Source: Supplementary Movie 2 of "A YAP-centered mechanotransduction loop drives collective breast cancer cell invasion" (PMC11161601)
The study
The authors grow organoids from mammary carcinomas of MMTV-PyMT mice, a mouse model of human invasive ductal carcinoma, place them in different 3D gels, and ask how tumour cells and the surrounding extracellular matrix affect each other.

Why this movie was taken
It is part of the basic description of organoids embedded in a 3D collagen I gel, with no knockdown or drug mentioned. The cells express histone 2B fused to mNeon, which marks nuclei (green). The grey channel is not named in the caption; the text says collagen I was seen by reflection microscopy in this movie, so grey is probably reflected light, which may also come from the cells. Time-lapse confocal imaging, a single panel, field 354 x 354 µm. The printed clock runs from 0 to 36.50 h over 147 frames, so about 15 min per frame; how long after embedding 0 h falls is not stated. Scale bar 50 µm.

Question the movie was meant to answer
What do the organoid's cells and the collagen around them do, if anything, over this time?

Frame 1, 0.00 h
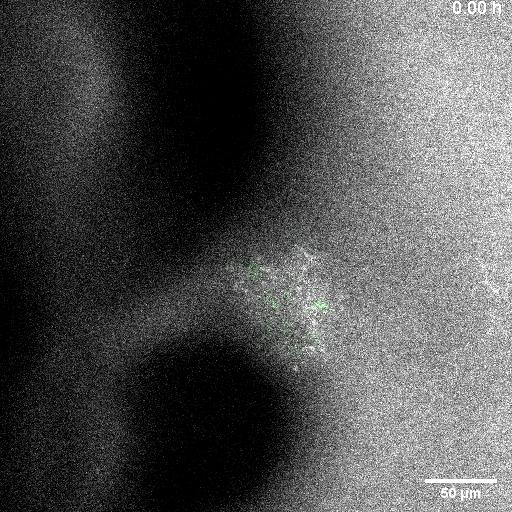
The system is a small mammary tumour organoid, a cluster of carcinoma cells held together by cell–cell adhesion and surrounded by collagen I, the main fibrillar protein of breast stroma. In other work, PyMT organoids in collagen I often send out strands of cells that stay attached to one another, led by protrusive cells that grip fibres through integrins, pull with actomyosin and cut matrix with proteases such as MT1-MMP. The collagen responds in turn: traction can align and densify fibres, and the stiffer matrix feeds back on adhesion and contractility. This movie asks which of these, if any, happens without perturbation.

At 0 h the organoid is a compact, slightly irregular group about 80 µm across, with no obvious strand leaving it. H2B-mNeon shows only a handful of faint nuclei, so cells probably lie above and below this optical plane, or express little reporter, and I would not count them. Patchy strong reflection coincides with the cluster and could come from cell surfaces, adjacent collagen or both. No organised fibres can be resolved in the surrounding gel, so there is no sign yet of alignment. The broad dark areas are probably uneven illumination or shadowing, and should not be read as degraded matrix.

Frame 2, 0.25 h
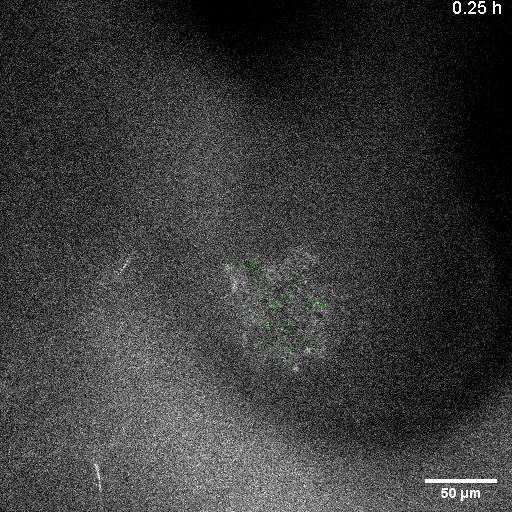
The organoid has not measurably changed in these 15 minutes. The H2B-mNeon nuclei that can be recognised in both frames keep their places relative to one another, and the cluster keeps its outline with no strand leaving it. Stable nuclear positions mean no collective movement or rearrangement large enough to see here, though cells could already be probing fibres with protrusions too fine for this signal to resolve.

The broad dark areas have shifted across the whole field, far too quickly and widely for proteolysis, which supports reading them as optical rather than as lost collagen. The change also makes the cluster's far flank easier to see, so that is not growth.

Two short, straight reflective segments now stand out in the gel, tens of micrometres from the cells. They are probably collagen fibres or bundles that have come into view, not newly assembled ones. Neither points at the organoid, so they give no evidence of traction-driven alignment.

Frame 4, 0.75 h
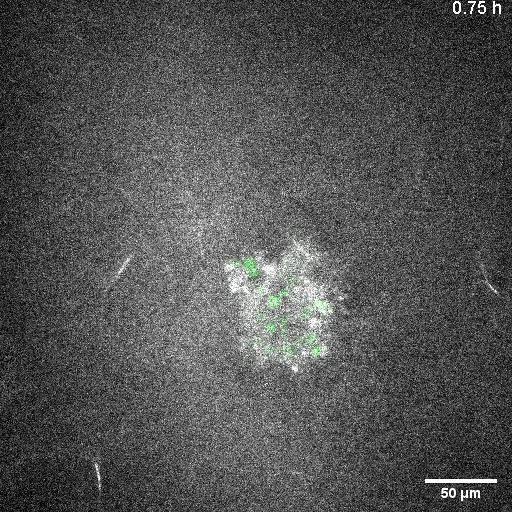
The organoid is still holding together as one adherent group and has not begun to invade. The H2B-mNeon nuclei that can be followed keep their arrangement, and no nucleus has left the cluster. Nuclei and reflection brighten together as the shadow clears, so this is recovered signal and not new histone expression or collagen deposition. It also corrects the first note: the nuclei looked few and faint at least partly because the shadow hid them, though one plane still does not give a cell count.

The collagen is mechanically quiet at this scale. The two distant fibres keep their position and angle, and a third, beyond the opposite flank, emerges from the shadow, so any pull from the cells has not measurably displaced the gel that far out. The organoid's edge is ragged, with a fine linear reflection on its upper lobe. This could be a fibre lying against the cells or a thin protrusion, and reflection alone cannot separate them.

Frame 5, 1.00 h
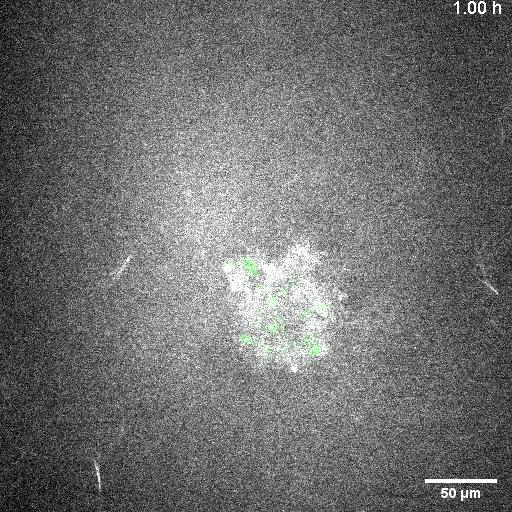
The organoid remains a compact, adherent group, and an hour into the recording it shows no invasion. The elongated H2B-mNeon nucleus at its upper flank and those in the interior and at the lower edge keep their places, so the cells have not visibly exchanged neighbours or advanced into the gel. One nucleus at the lower flank has become distinct where there was only faint signal. A cell or its nucleus may have shifted a few micrometres in depth, or the focus may have drifted slightly; a single plane cannot tell these apart, and nothing suggests a division.

Reflection has risen in the cluster and in much of the gel together, so the whiter organoid is not evidence of collagen being gathered or compacted, and the paler nuclei do not mean lost histone. That brightness also hides the fine line on the upper lobe, leaving its identity open. The three distant fibres hold position and angle, though parts of two have faded, probably optically, so no matrix pulling is detectable there.

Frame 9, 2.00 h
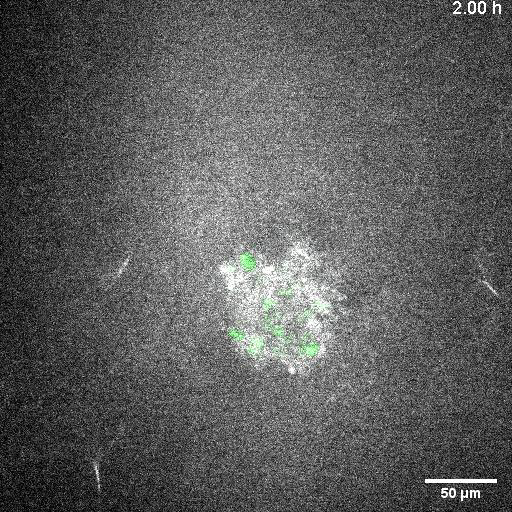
The organoid's cells are starting to move within their group while staying attached to it. The nucleus at the lower flank, only just distinct an hour ago, has shifted roughly 7 to 8 µm outward in steady steps and now sits at the cluster's edge. The upper-flank nucleus has moved a few micrometres outward, mostly in the second half hour, and now looks rounder. The distant fibres have not moved, so this is not stage drift. It supports cell movement as at least part of why the lower nucleus appeared earlier.

These edge cells are probably gripping collagen and pulling themselves outward, though neighbours could also be pushing them. The rounding could be nuclear rotation, reduced squeezing or preparation for mitosis; no condensed chromosomes are visible. Another nucleus has appeared just inside the lower one, more likely entering the plane than born by division.

No strand extends into the gel, and the fibres show no pull, so this is local rearrangement, not established invasion.

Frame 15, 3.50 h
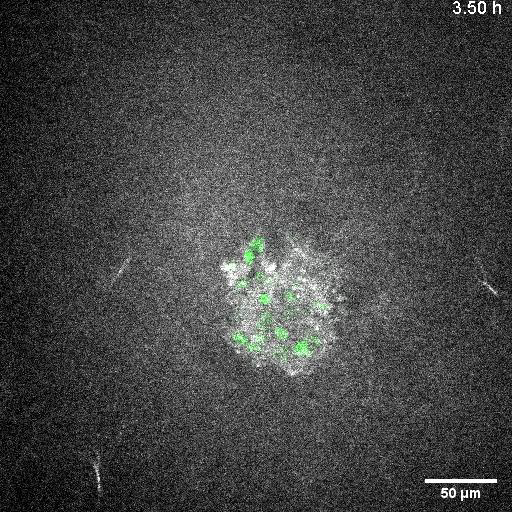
The organoid's upper flank has become its most active site, where a second nucleus has joined the first. The H2B-mNeon nucleus there moved about 5 µm outward and rounded by 2.5 h. A dimmer signal emerged against its outer side by 2.75 h, and their centres separated from about 6 to 10 µm by 3.5 h, with the outer one leading into the gel. The original nucleus stayed within about 1 µm of its place and kept its brightness, and no condensed bar of chromatin appeared. A second cell sliding past it, or rising into the plane, is therefore more likely than division, though a quick mitosis between frames cannot be excluded.

The pair points roughly outward, so it could become a small leading bud, probably through traction on collagen, though pushing by neighbours would look similar. The lower-flank nucleus made no further outward progress, so movement is local rather than general expansion. More interior nuclei are now distinct, partly because reflection has dimmed. The distant fibres still hold position and angle, showing no measurable long-range pull.

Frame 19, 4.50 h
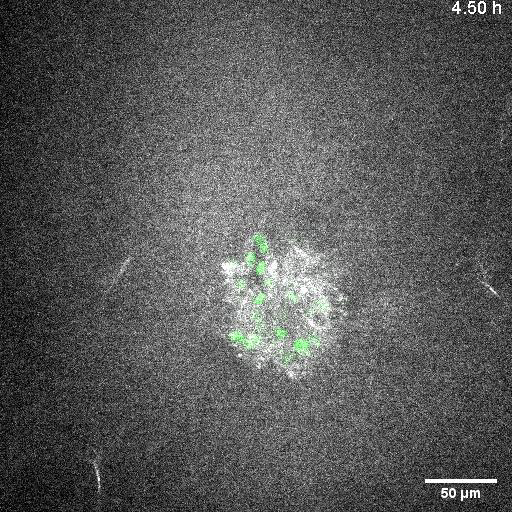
The organoid's upper flank is turning from a pair of nuclei into a short file, probably the start of a small leading bud. A third H2B-mNeon nucleus behind the pair has moved about 6 µm outward in fairly steady steps and brightened. Cells therefore seem to be feeding forward from inside the group, which keeps recruitment, rather than division alone, plausible for the earlier pair. The leading nucleus has become elongated, almost two-lobed, and its front is only about 3 µm farther out; it may be squeezed by confinement, or a second nucleus may overlap it. The middle nucleus made no net advance, so the cells are rearranging more than the bud is lengthening.

A faint line now lies just beyond the leader, and a clearer one runs along the neighbouring upper lobe. These could be tensed collagen fibres or protrusions, but fibres entering focus would look alike. The distant fibres have not moved, so any traction remains local.

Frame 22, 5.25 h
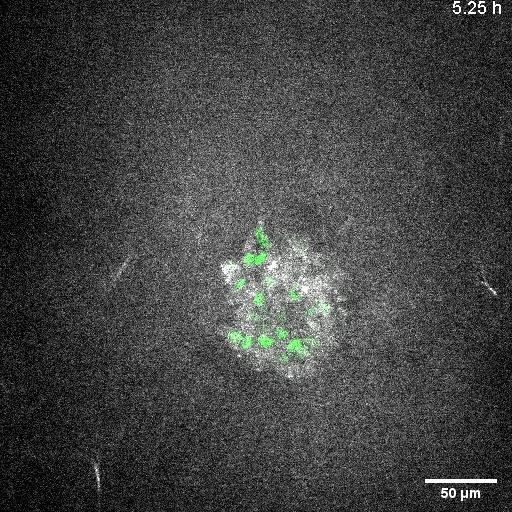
The organoid's upper bud is growing forward, with follower cells closing up behind its leader. The leading H2B-mNeon nucleus has advanced another 3 to 4 µm in small steps and become narrower along the direction of travel, as expected of a cell squeezing between fibres or being pulled from its front. A reflective tip beyond it has moved out too, suggesting a protrusion on collagen, though a fibre could look the same. The third nucleus moved about 6 µm, mostly in the last half hour, and caught up with the stationary middle one. The two now lie side by side, so the single file I described has become a leader with a pair behind it.

In the lower part of the organoid, a nucleus brightened and moved sideways by about 5 µm, more likely entering the plane than newly divided. A faint, roughly radial line has appeared in the gel beyond the upper lobe; it may be a fibre coming into focus, so it does not establish alignment. The distant fibres show no convincing displacement.

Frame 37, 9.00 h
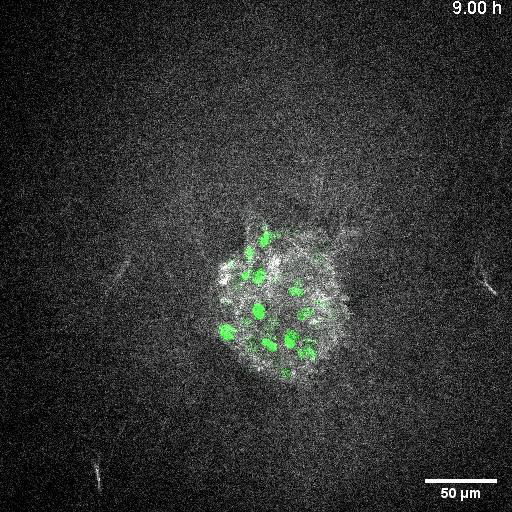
The organoid's upper bud is changing the cell at its front rather than lengthening: a follower has drawn level with the original leader and is overtaking it. The leading H2B-mNeon nucleus broke into small, dim patches from about 7.5 h, probably as it tilted or sank partly out of the plane, though nuclear fragmentation cannot be excluded. A faint remnant still lies at the same place at 9 h, now just beside one of the paired followers, which advanced about 14 µm to reach it. Its partner moved only about 5 µm. Two nuclei farther back have moved 6–8 µm toward the bud, so it still recruits from inside. Leadership therefore seems exchangeable, as in other collectively invading carcinomas, but the growth I described at 5.25 h has not continued.

The lower flank is also moving outward: one nucleus shifted about 6 µm, and another, if it is the same one, about 10 µm, mostly after 7.75 h.

Several faint, roughly radial lines now show beside the bud and upper lobe. The gel is also beginning to be drawn in: collagen on opposite sides of the organoid has crept closer together by roughly half a micrometre since the early hours, too little to see by eye. Traction is the likely cause, as contracting tumour spheroids displace collagen inward in other work (PMC7192581).

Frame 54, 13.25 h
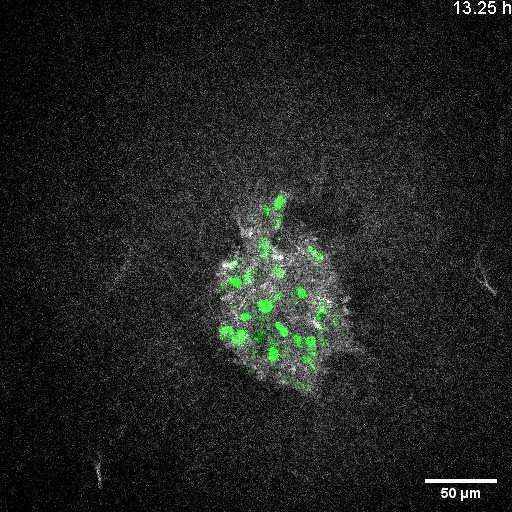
The organoid's upper bud has become a short multicellular strand, so invasion has resumed after the pause at 9 h. The former follower now leads: its H2B-mNeon nucleus advanced about 28 µm, 10–12 µm of it in the first 45 minutes and then in smaller, uneven steps. Such bursts would fit cycles of gripping, pulling and clearing collagen, though proteolysis is not visible. A dim nucleus, probably the leader it overtook because it sits where that one faded, held back until about 11.75 h, then brightened and advanced about 10 µm behind it. A third, dimmer one appeared beside the leader, and an interior nucleus moved about 20 µm to the strand's base. Reflection bridges strand and body, consistent with cells that remain attached.

At the lower-left flank, one nucleus was replaced by two touching signals at 11 h, soon about 10 µm apart. Division is plausible, but a neighbour may have entered the plane.

Reflection at the strand's base could be gathered collagen or cell surface. The wider gel keeps creeping inward, by about 0.3 µm close to the organoid and 0.2 µm at roughly 100 µm from it, and the fibre beyond the left flank has tilted slightly toward the cells. The pull is therefore weak but reaches well beyond the strand.

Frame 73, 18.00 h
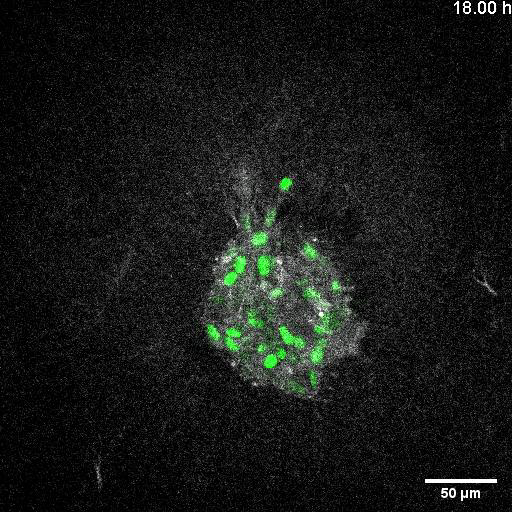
The organoid's upper strand is stretching apart: its leader has outrun the cells behind it, so the advance is no longer well coordinated. The leading H2B-mNeon nucleus moved about 10 µm in the first 45 minutes, slowed, and advanced again until about 16.5 h, before swinging back about 9 µm. Two dim nuclei now lie at the strand's base, so the leader's gap to the nearest has roughly doubled to 24 µm. A thin line still bridges it, probably a cell process or collagen fibre; recoil of a tether could explain the pullback, but so could lost grip.

Recruitment continues: one interior nucleus travelled about 28 µm toward the strand. The radial lines beside it have become a clearer fan, strengthening the case for local collagen alignment, though protrusions could contribute.

At the lower-left flank, the outer nucleus moved about 10 µm outward. On the opposite flank, a nucleus-free wedge of reflection suggests a broad protrusion. The distant fibres remain in place.

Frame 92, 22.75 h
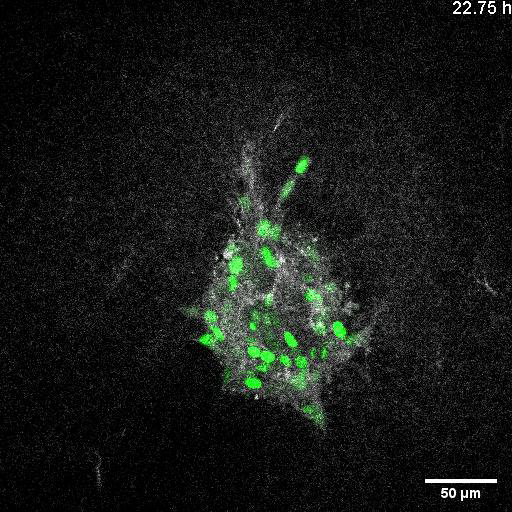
The organoid is now invading from several flanks, and its upper strand has regained coordination, correcting my 18 h impression of a leader outrunning its followers. The leading H2B-mNeon nucleus retreated about 5 µm until 19.5 h, jumped roughly 11 µm within the next hour, then crept onward. An elongated follower advanced with it, so their gap narrowed to about 20 µm, as expected if the cells stay attached. A dim nucleus beside them moved about 12 µm outward into the lengthening radial reflection, probably aligned collagen serving as a track, with some cell protrusion. Two nuclei now share the strand's base; recruitment fits as well as division.

Elsewhere, nuclei have entered the wedge that lacked them, supporting its cellular identity. Pointed outgrowths carrying faint nuclei extend from the left flank and the lower tip, the latter by about 20 µm. The resulting angular outline suggests traction at several sites.

A straight fibre has emerged beyond the leader but stays put, so it may simply have come into focus. The older distant fibres show no convincing displacement.

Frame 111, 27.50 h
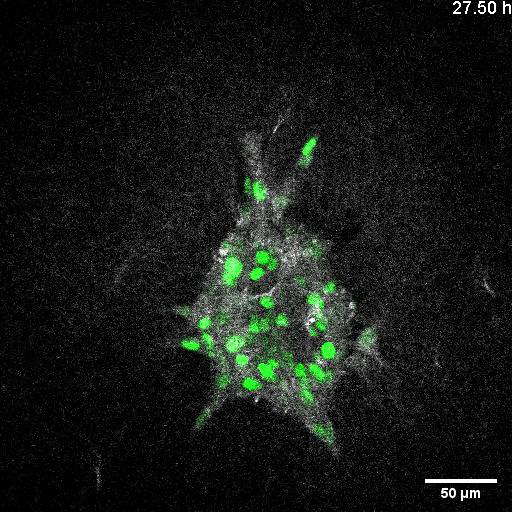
The organoid's invasion has become clearly multidirectional, with cells filling the upper strands while outgrowths elsewhere lengthen. The upper leader's H2B-mNeon nucleus moved back and forth before it gained ground: it advanced about 6 µm by 23.5 h, had slipped all the way back by 24.5 h, then moved about 8 µm in the next half hour and continued until nearly 27 h, leaving its tip about 14 µm farther out. Its follower jumped about 14 µm just before 26 h, halving their gap to roughly 10 µm. This uneven advance fits repeated loss and renewal of grip, with an attached follower catching up along the cleared path.

Two base nuclei moved over 20 µm outward, one of them into the neighbouring radial reflection, whose tip barely advanced. That band therefore includes cell bodies, more than I suggested at 22.75 h, though collagen may still guide them.

At the lower-left flank, a nucleus moved into a thin process between about 24 and 25 h, and this outgrowth now extends some 30 µm. The process came first and the nucleus followed. The lower tip gained about 20 µm, its nucleus following. Two extra interior nuclei near the upper strand probably entered the plane, although division remains possible. Collagen within about 50 µm of the organoid was drawn inward by roughly half a micrometre or more, and hardly at all farther out, so this spread of invasion goes with renewed pulling on the nearby gel.

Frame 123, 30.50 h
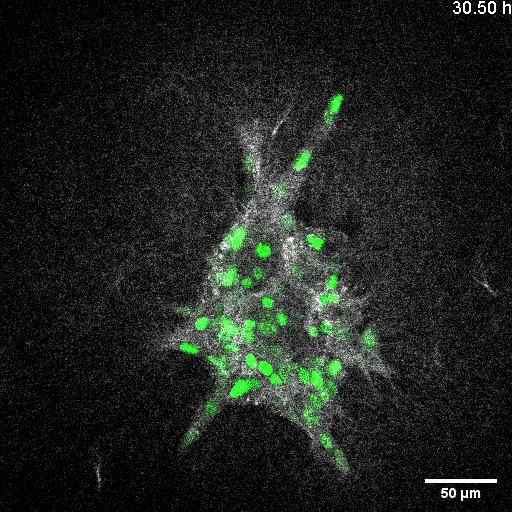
The organoid's upper strand is now in its fastest sustained advance, with trailing cells keeping pace. The leading H2B-mNeon nucleus moved about 35 µm in 3 h, without the earlier pauses, and its dim follower stayed roughly 10 µm behind. Reflection now bridges them to the body more continuously, consistent with linked cells moving along a cleared collagen path.

A base nucleus I had placed on the neighbouring radial branch turned at about 28.5 h, entered the leader's strand and elongated, travelling some 35 µm. Cells can therefore switch routes, perhaps favouring the one already opened. The other branch keeps a dim nucleus that moved about 15 µm outward, while its tip advanced less.

Both lower strands gained about 15 µm and now hold two nuclei in file, so recruitment extends beyond the upper strand. The smooth, concave edge between them suggests tension. One large interior signal separated into two by 29 h, either overlapping nuclei parting or a division whose mitosis was not seen. The distant fibres remain in place.

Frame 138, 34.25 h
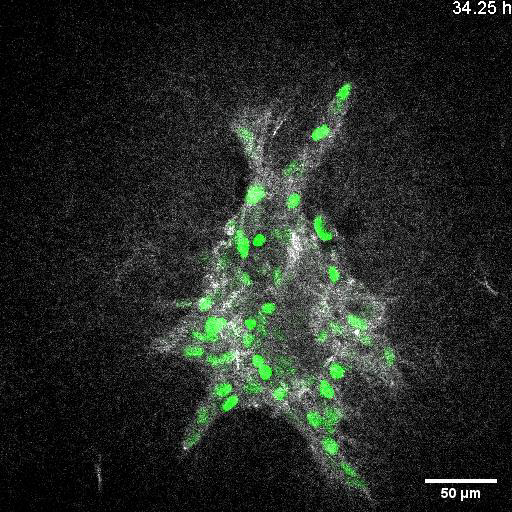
The organoid's upper strand has switched from racing forward to filling in. The leading H2B-mNeon nucleus stalled, even slipping back slightly by about 32 h, then gained roughly 7 µm after 33.5 h. The elongated nucleus behind it moved over 20 µm, mostly by 33 h, cutting its gap to the leader from about 45 to 32 µm. Stop-and-go has therefore returned; the tip may be rebuilding its grip on collagen or clearing the way.

Recruitment is strong: a large nucleus on the upper-left flank moved about 33 µm, fairly steadily, to where the strands fork, with another following. The left branch's nucleus advanced about 20 µm into its tip, now a spread fan, either protrusions or collagen fibres.

The other fronts act independently. The lower-right strand gained about 20 µm, its leading nucleus moving mostly by 31.75 h. The lower-left strand advanced and then gave way: its front nucleus moved about 11 µm outward by 32.5 h, then slid back almost as far, mostly after 33.25 h, as a follower came up behind it. Lost grip or pull from the attached follower could explain this. A nucleus at the upper-right shoulder jumped about 12 µm, then curved, probably bending around an obstacle. The distant fibres remain in place.

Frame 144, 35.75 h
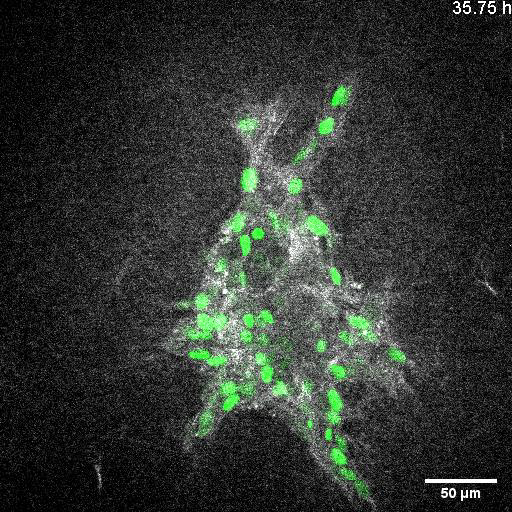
The organoid's lower-right strand is now both growing and moving, because one of its cells divides while the strand stays invasive. An H2B-mNeon nucleus near the strand's base condensed into a bright bar by 35.0–35.25 h, as a metaphase plate would look, then split into two compact signals about 8 µm apart at 35.5 h and 15 µm at 35.75 h. This is the clearest mitosis so far, and it shows that strands can gain cells locally as well as by recruitment. Meanwhile, neighbouring nuclei advanced about 9 µm outward.

The upper strand is still closing up. Its leader gained about 7 µm by 35.0 h, then appeared to drop back about 10 µm, mostly in the last 15 minutes. That could be lost grip, or the dim nucleus behind it entering focus instead. Trailing nuclei moved 6–13 µm outward, one of them stretched along the strand.

The lower-left strand keeps retreating: its front nucleus slid a further 8–9 µm back toward its follower by 35.25 h and then dimmed beside it. The strand's reflective tip stayed where it was, so the cell body withdrew along a process or track that remains. The crescent-shaped shoulder nucleus rounded out, probably as squeezing eased. The distant fibres remain in place.

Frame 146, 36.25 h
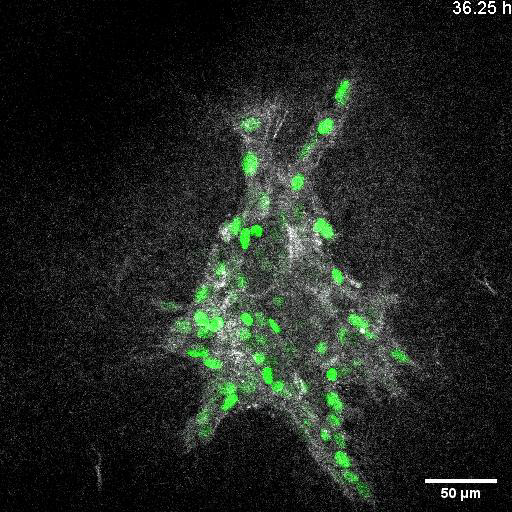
The organoid's main movement has passed to the upper-left branch, where cells are filling in behind a stalled tip. The large H2B-mNeon nucleus there moved about 11 µm outward at an even pace while the tip nucleus stayed put, and a dim interior nucleus followed by about 13 µm to the branch's base. That fits cells climbing a path already opened. The fine straight line beside the tip persists, more likely a tensed fibre than a short-lived protrusion.

The upper-right leader regained only 2–3 µm, with those behind it nearly still. On the left flank an elongated nucleus advanced about 10 µm, so small fronts remain active.

In the lower-right strand, the two daughters stayed about 15 µm apart while their compact signals grew larger and dimmer, as expected when chromatin decondenses into new nuclei. This strengthens the mitosis reading, although the inner daughter may be leaving the plane. The strand's outer nuclei crept only 2–3 µm. The distant fibres remain in place.

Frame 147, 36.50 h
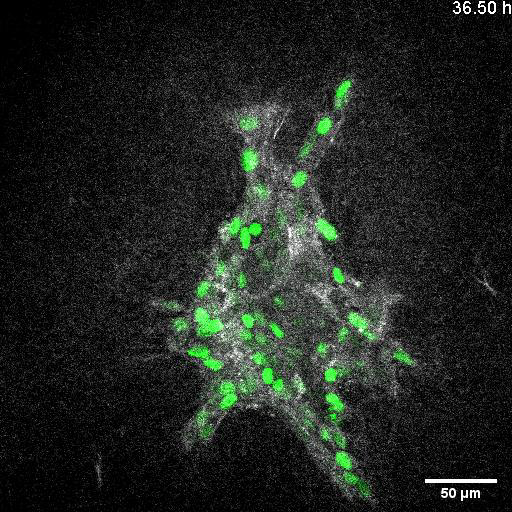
The organoid's upper-left branch is still filling from behind while its tip waits. The dim H2B-mNeon nucleus at the branch's base advanced about 6 µm, but the large one ahead gained only about 3 µm and the tip nucleus stayed put, so cells are bunching up along the path. The fan at the tip looks fuller, though without a clear step in one frame this need not be new protrusion. The upper-right leader also held its position.

In the lower-right strand, what is probably the inner daughter shrank to small, dim patches, favouring its departure from the plane.

Over 36.5 h, a compact cluster about 80 µm across became a multi-branched invader spanning about 290 µm, probably through traction, cell recruitment, some division and perhaps proteolysis. Near the strands, collagen seems to have aligned, though protrusions may contribute to the radial lines. Farther out the gel was not still: collagen on opposite sides of the organoid drew together by roughly 1 to 1.5 µm, and the fibre beyond the left flank turned slightly toward it. Remodelling was therefore strongest beside the strands, with a weak inward pull extending across the field.

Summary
The tumour organoid works as a mechanically linked group: cells at its edge probably grip collagen and pull, while attached cells follow the routes they open. From 0 to about 1 h it stayed a compact cluster about 80 µm across. By 2 h edge nuclei were moving outward, and by 3.5–5.25 h a small bud had formed on the upper flank. The bud paused near 9 h as its front nucleus dimmed and a follower overtook it, then became a short strand by 13.25 h. From 22.75 h other flanks invaded too, and by 30.5 h multinucleate strands extended upward and downward. Leaders advanced in bursts and sometimes slipped back, and the lower-left strand's front nucleus retreated about 20 µm after 32.5 h, while followers kept filling in elsewhere. One convincing mitosis, at 35.0–35.75 h, shows division within a strand. By 36.5 h the organoid spanned about 290 µm, with its strands still joined to the body. The gel was meanwhile drawn slightly inward. Proteolysis is inferred, not seen, and traction is inferred from that gel movement.

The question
The movie answers the question clearly for the cells and more modestly for the collagen. Cells invade collectively in several directions, as comparing 0, 13.25, 30.50 and 36.50 h shows. Radial reflective lines near the upper strands, clearer from 18 h, suggest local collagen alignment, but cell protrusions reflect too; in the paper's Movie 1, K14-reporter organoids also gather dense fibrous signal in fans that extend beyond the nuclei at their pointed corners. Farther away, the fine texture of the gel creeps toward the organoid. Collagen on opposite sides, about 100 µm or more from its centre, came roughly 1 µm closer by 13 h and 1 to 1.5 µm closer by 34 h, with a pause between about 14 and 23 h. This is too small to see by eye, but it matches the inward-directed collagen displacement found around other tumour spheroids (PMC7192581). With a single plane, changing brightness and no perturbation, the movie cannot establish that contractility caused it, that the cells caused the alignment or that alignment guided them.

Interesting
Leadership and route appear flexible. A follower overtook the leader by 9 h, the old leader probably then followed it, and a base nucleus switched strands after 28.5 h. Leading may be a temporary state favoured by an opened path. I am fairly confident of the switch, less so of the overtaking, because the old leader was dim. 3D tracking with mosaic labels and laser-cut collagen tracks would test it.

The organoid's edge between the two lower strands is smooth and concave at 30.5 and 36.5 h. It may be a tensed contractile border spanning the strands. I am moderately sure of the shape and unsure of the cause. Imaging F-actin and myosin, then cutting the edge and measuring recoil, would test it.

A fibre between the upper branches, visible from about 16 h, did not move outward as the strands lengthened beside it; its near end crept perhaps 3 to 5 µm toward the organoid. Strands may advance by reeling collagen in. Confidence is low with one fibre, since more of it coming into focus would look similar; 3D traction microscopy with beads and labelled collagen, with and without myosin inhibition, would show.

